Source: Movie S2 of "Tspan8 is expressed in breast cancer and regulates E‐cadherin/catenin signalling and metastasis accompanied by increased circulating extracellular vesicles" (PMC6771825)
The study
The authors examine Tspan8, a membrane-spanning scaffold protein, in human breast tumours and metastases, and test what it does to cell adhesion, growth, movement, metastasis and extracellular vesicle release, using a rat breast cancer model.

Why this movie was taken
It is part of the 2D migration tests. MTPa cells, a rat breast cancer line that normally lacks Tspan8, were stably transfected to express it (MTPa-Tspan8). A confluent monolayer was scraped to make a cell-free 'wound' and followed by time-lapse microscopy; the paper gives 24 h of observation. The companion Movie S1 shows MTPa cells without Tspan8. This is a single greyscale transmitted-light view with no fluorescent marker; the cell-free strip runs vertically between two cell sheets. The printed clock runs from 3/4/2011 6:08:41 PM to 3/5/2011 12:08:57 PM, about 18 h in 55 frames, so about 20 min per frame if evenly spaced. No scale bar is shown.

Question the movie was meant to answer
How do cells expressing Tspan8 behave at the edges of a scratch, individually and as a sheet, and how does the cell-free area change over time?

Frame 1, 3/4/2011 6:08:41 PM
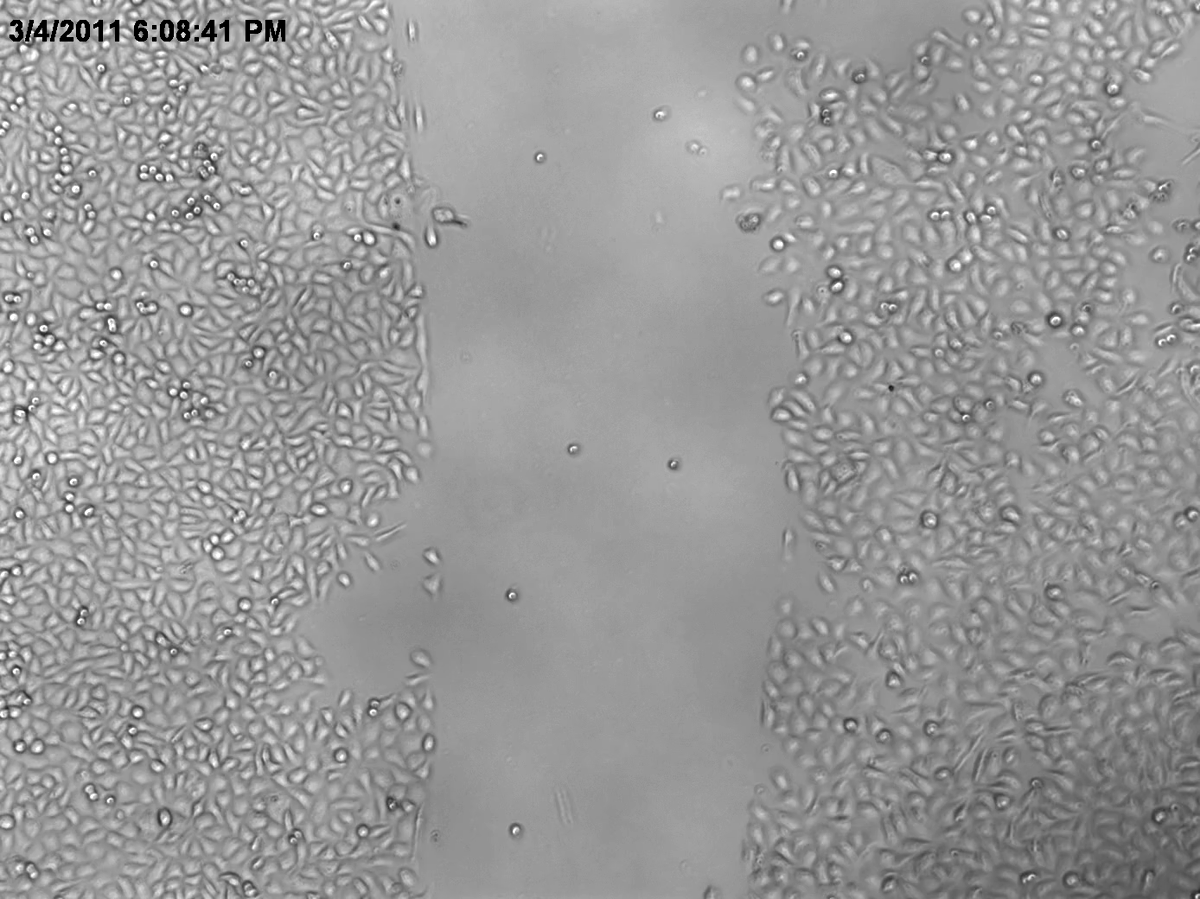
These are two sheets of MTPa-Tspan8 rat breast cancer cells facing each other across a freshly scraped strip. Tspan8 is a tetraspanin: it sits in the membrane and gathers partners, in other cells including integrins and cadherin-linked adhesion proteins, into clusters that can alter grip on the substrate and on neighbours. Scraping frees edge cells from contact on one side. In migrating sheets generally, such cells polarise, push out actin-driven lamellipodia, form new integrin adhesions and pull forward, while cell-cell junctions decide whether followers come along or leaders break away. The test is whether cells carrying Tspan8 advance as a sheet, singly, or both; their effect can only be judged against Movie S1.

For now the cells show little sign of a migratory response. The margins still follow the scrape, with some slender cells lying along the edge rather than pointing into the gap, and no broad lamellipodia are resolvable. The left sheet is tightly packed, apart from a bay probably torn by the scrape; the right is looser, with internal gaps, so the two edges may not behave alike. Rounded, refractile cells on the sheets could be mitotic, dying or loosely attached; the few in the gap are probably dislodged cells.

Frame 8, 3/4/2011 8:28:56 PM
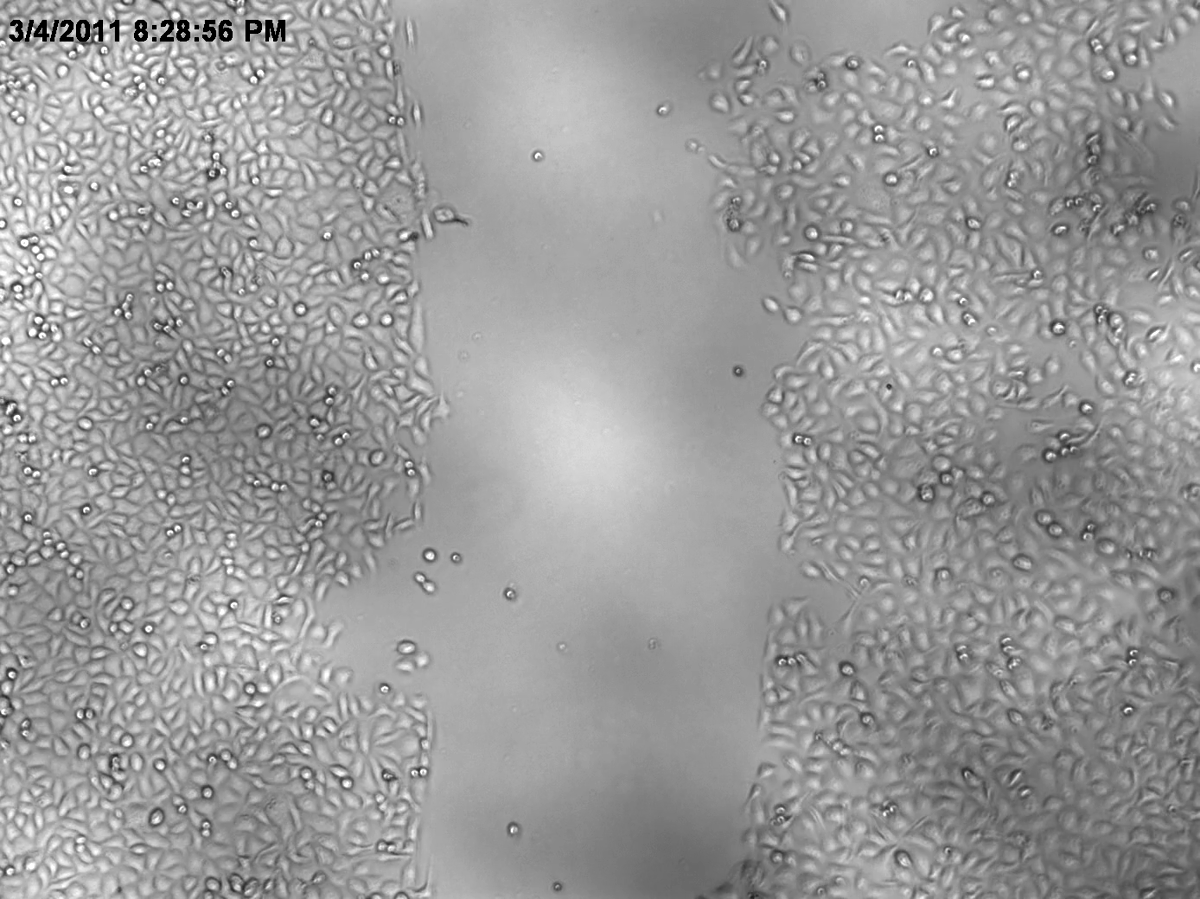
The Tspan8-expressing cells have begun to move, but unevenly, and after 2 h 20 min the strip is only slightly narrower. The clearest advance is on the upper part of the right margin, where loosely packed cells have shifted into the gap as small groups with spaces between them. Weaker crowding or fewer junctions there may let them move more independently. The straighter stretches of both edges still largely follow the scrape, with slender cells aligned along it, although one left-edge cell has pushed a fan-like protrusion into the gap, probably an actin-driven lamellipodium. Cells around the torn bay are also spreading into it, making it shallower.

At the bay's mouth, two attached cells rounded up and one now appears as a touching pair, which fits mitosis and division. Some rounded cells are therefore probably dividing, so proliferation may add to closure alongside migration. Whether Tspan8 causes this pattern cannot be judged from this movie alone.

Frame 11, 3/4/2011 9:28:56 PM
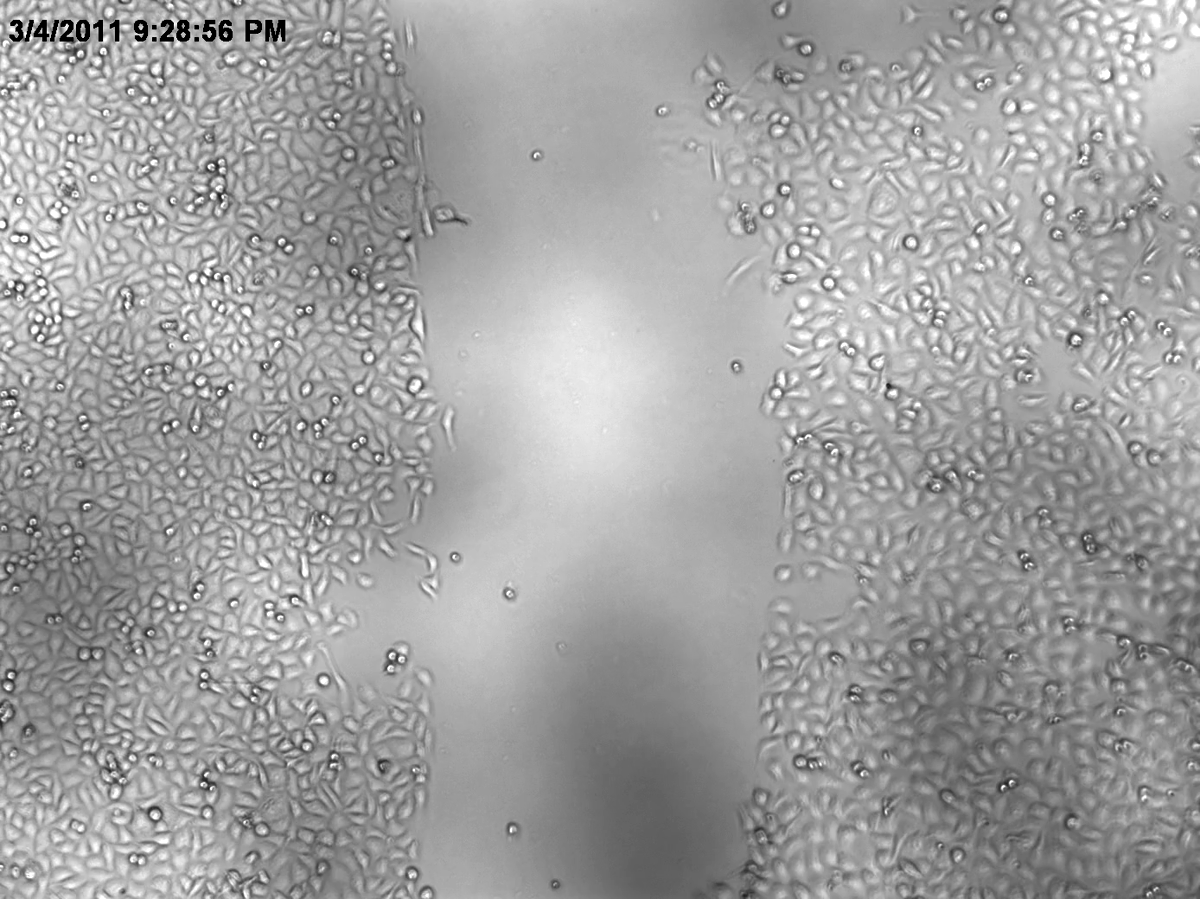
The Tspan8-expressing cells are mostly rearranging within and beside their sheets, and the main fronts make little net progress over this hour. In the right sheet, cells spread and shift into an internal gap, shrinking it. Free space behind the margin therefore competes with the wound as a place to move, which may partly explain the slow front. Near the upper right margin, a few cells have become long and thin and lie detached in the gap, more like single-cell movement than a cohesive advance.

On the left edge, the cell that had extended a fan now lies just outside the sheet, slender and parallel to the edge. Its protrusion did not become sustained forward migration, perhaps because its polarity is still unstable.

At the bay mouth, rounded cells have flattened and elongated, as daughters do when they re-form adhesions after mitosis. Just behind the right margin, a single rounded cell became a touching pair within 20 min, further supporting ongoing division.

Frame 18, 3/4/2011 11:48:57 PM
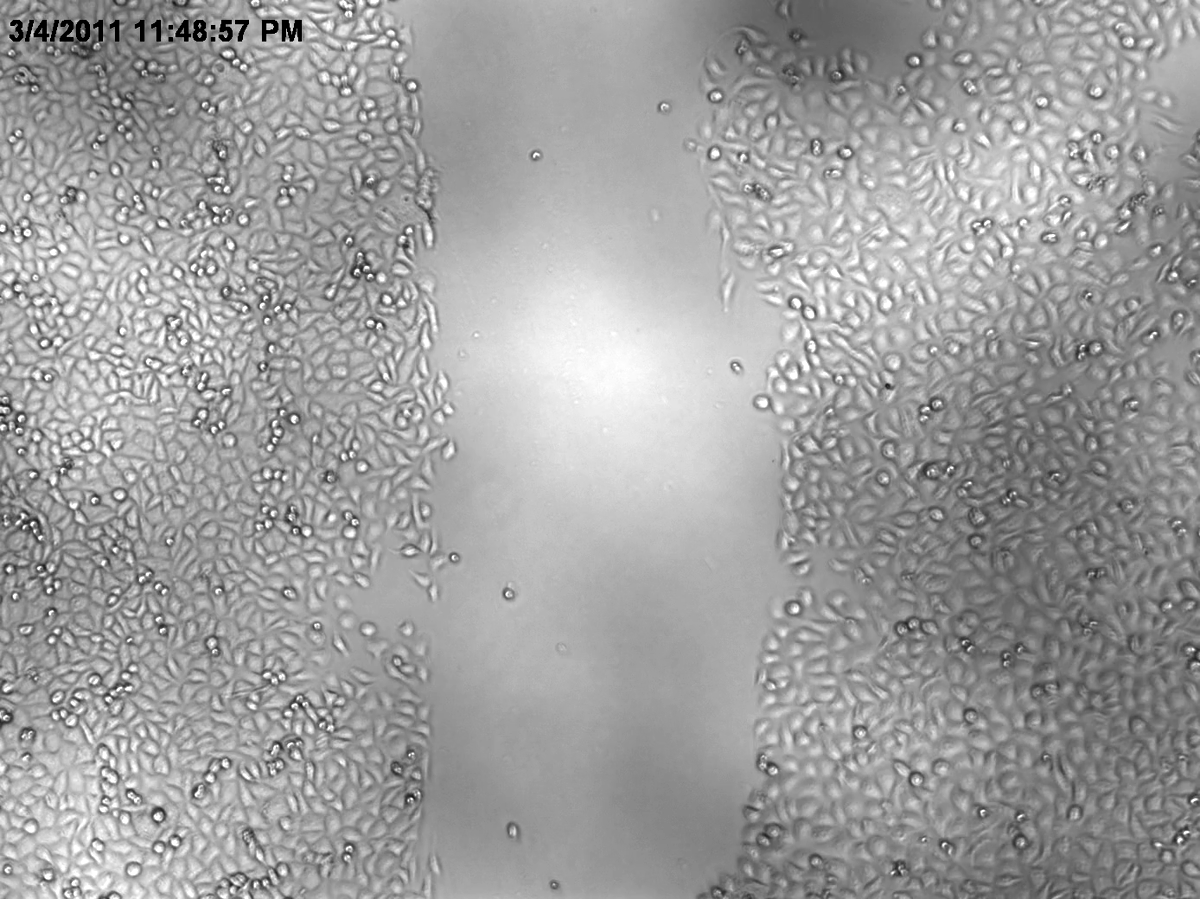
The Tspan8-expressing cells are filling in irregularities along their margins faster than they are crossing the wound. Over 2 h 20 min, cells from the back and sides of the left bay and the right-hand notch move into both; the bay loses more than half of its remaining open area, while the strip beyond the recesses loses only about 3%. Cells in a concave edge have free substrate close by and neighbours on several sides, so spreading, pushing from behind and new daughters can all help fill it.

At the upper right, cells have filled much of the space behind the elongated outliers, so what looked like single-cell escape is now closer to a loose advance with followers. The mid-left margin has crept forward by about a cell width. Higher on that edge, a dark, granular cell that had held a stiff-looking process into the gap, almost unchanged since the start five hours ago, swings back against the sheet by 11:28. A process that never moved for so long was probably not an active lamellipodium; the cell may have been damaged by the scrape.

An edge cell at mid-left rounds up and becomes a touching pair by 11:08, consistent with division. Two cells at the right margin have also rounded up in place, probably entering mitosis; neither has visibly divided.

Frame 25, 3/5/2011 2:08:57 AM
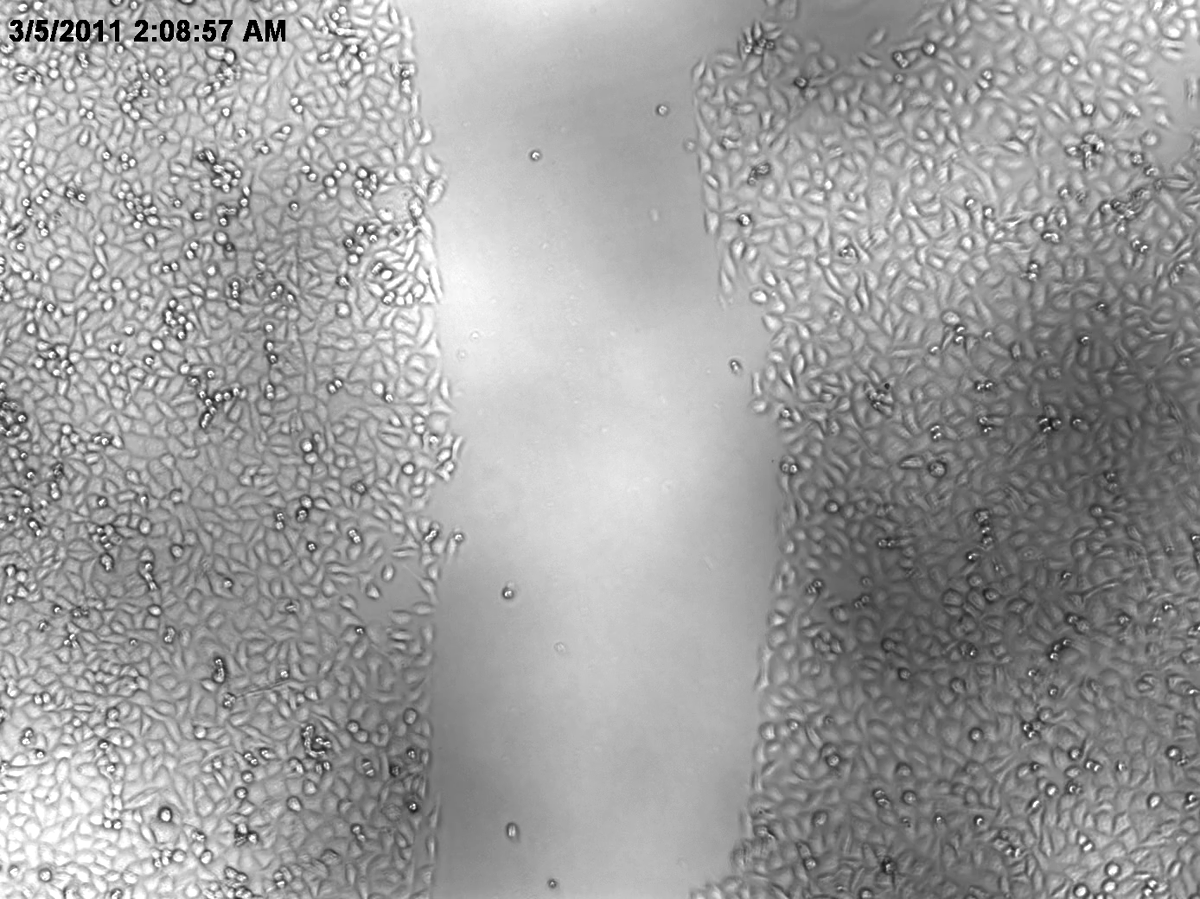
The Tspan8-expressing cells have mostly finished smoothing their margins, while the open wound has narrowed only slightly in these 2 h 20 min. The right-hand notch has filled to a nearly continuous edge, and the left bay has shrunk to a small pocket between the sheet and a few cells at its mouth. Filling by cells behind and beside these recesses still fits local spreading and crowding better than strong outward migration.

The upper right group and the mid-to-upper left margin have crept forward by about a cell width or less, with neighbours close behind, so the advance now looks more sheet-like; the lower fronts barely move. Many edge cells remain slender and parallel to the wound, and no sustained leader cells or broad lamellipodia are visible. Persistent outward polarity is probably weak, and cell-cell tension could be holding the edge in line, though neither can be measured here.

The two cells that had rounded up at the upper right margin give touching cells within about 20 and 60 min and re-flatten, confirming that they were dividing. At the very edge on the left, another cell stays round for about an hour, splits into a pair at about 1:28 and flattens. Edge cells therefore drop out of migration for up to an hour when they divide.

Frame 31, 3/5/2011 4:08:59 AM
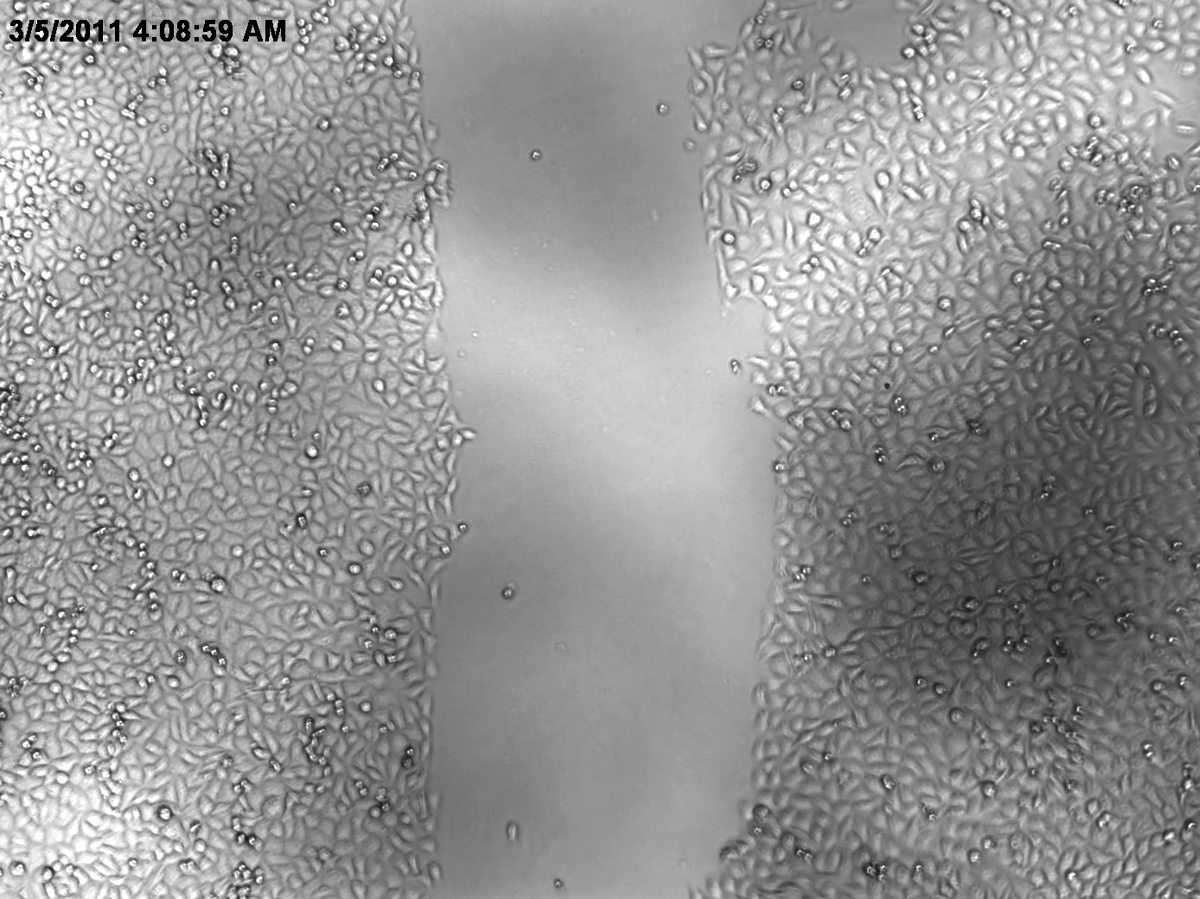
The Tspan8-expressing cells have almost closed the left bay, but the wound itself is barely narrower after two more hours. Cells spread into the former pocket and join those at its mouth, leaving only a slit about a cell long behind a nearly continuous left margin. The fronts on either side have moved only a fraction of a cell width, so losing these recesses has not been followed by faster outward migration.

Edge cells still probe the gap. Below the upper right group, cells briefly point outward, then the edge is again lined by a slender, parallel cell. On the mid-left margin and beside the former right notch, pointed or triangular cells face the gap without pulling followers forward. Protrusion is therefore possible, but probably does not become persistent traction, through weak polarity or restraint by neighbours.

At the upper right margin, a rounded cell became a touching pair within about 20 min and then flattened, consistent with division; the cell just below it has since rounded up. A refractile cell a little deeper stayed round for the whole two hours, too long for ordinary mitosis, so it is more likely stalled, dying or loosely attached.

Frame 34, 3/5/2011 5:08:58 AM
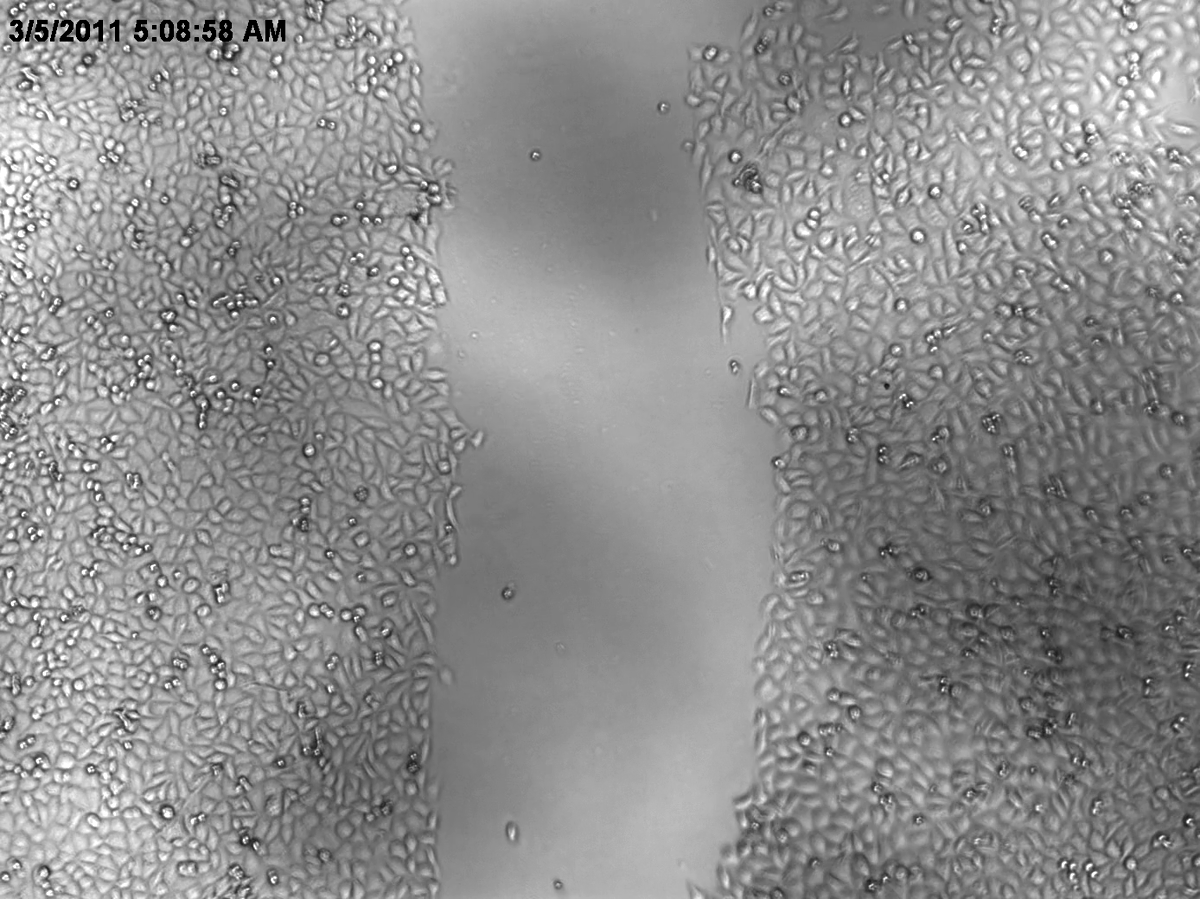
The Tspan8-expressing cells are still moving, but much of the visible edge movement runs along the wound, and the two fronts are hardly closer after this hour. At the lower tip of the upper right group, a cell stretches thin and slides past its neighbours parallel to the wound. Just below, a pointed edge cell gives way to a slender cell lying nearly on the same line. This weakens restraint by neighbours as the whole explanation: these cells are motile and partly free, yet not heading outward. They may be guided by a ridge or altered coating left by the scrape, though no such cue is visible.

One mid-left edge cell pushes slightly further into the gap, without followers advancing.

In the right sheet, two single rounded cells, one near the margin and one deeper, became touching pairs within 20 min and then began flattening, consistent with division. Proliferation therefore continues without clearly moving the front.

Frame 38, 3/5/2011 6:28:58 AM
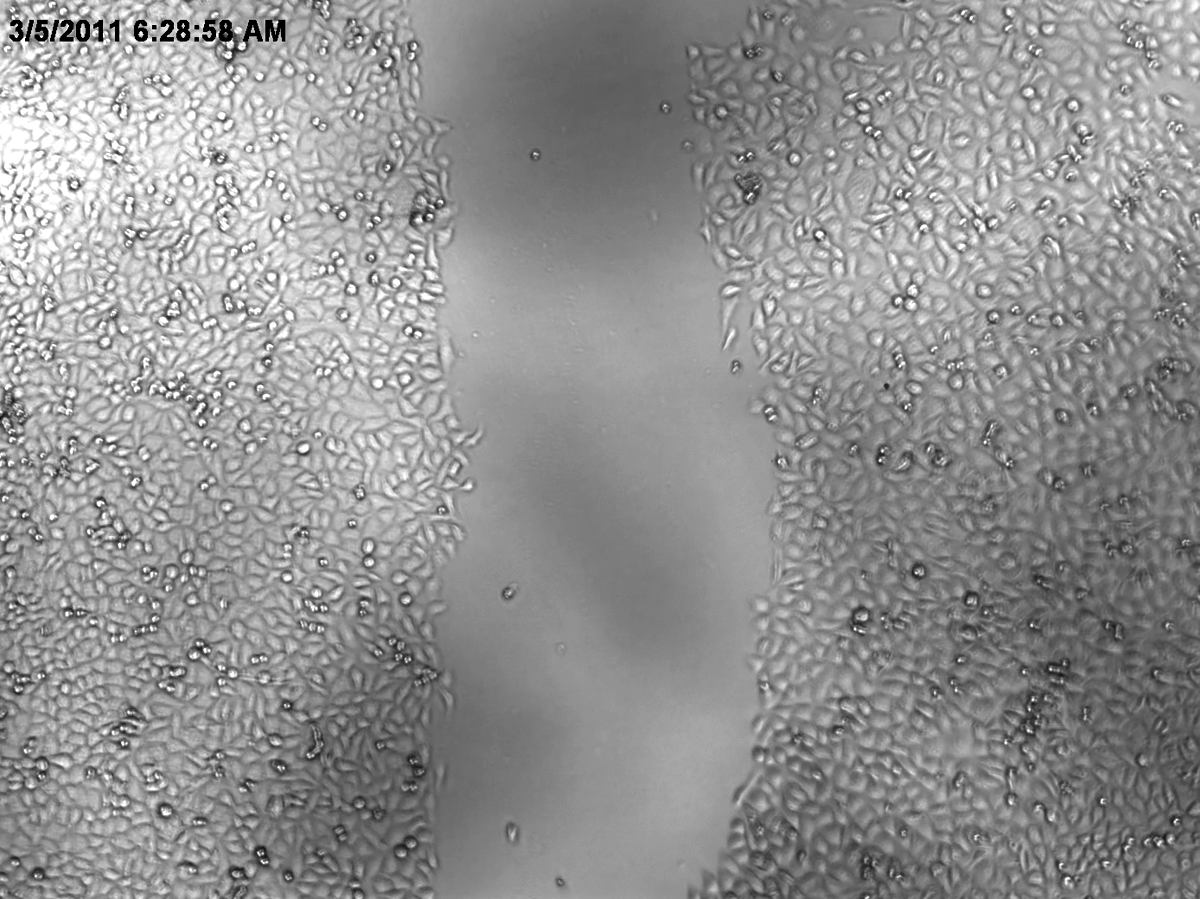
The Tspan8-expressing cells on the mid-left margin are turning outward as a small group. The slender cells that lay along the edge below the earlier projecting cell have given way, mainly in the last 40 min, to several short, pointed cells facing the gap, with others close behind. This weakens a fixed scrape-made ridge as the main brake here, because this stretch can host either orientation. More likely, protrusion is switching on locally as neighbours shift, but the gain is a cell width at most.

Elsewhere the fronts barely advance. At the lower tip of the upper right group, slender cells still lie roughly parallel to the wound, so polarity is not coordinated across the margins.

Deep in the left sheet, a rounded cell becomes a touching pair within about 40 min, consistent with division. However, many refractile clusters and one nearby single cell stay rounded for the full 80 min, so these are more likely loosely attached, dying or stalled than passing through ordinary mitosis.

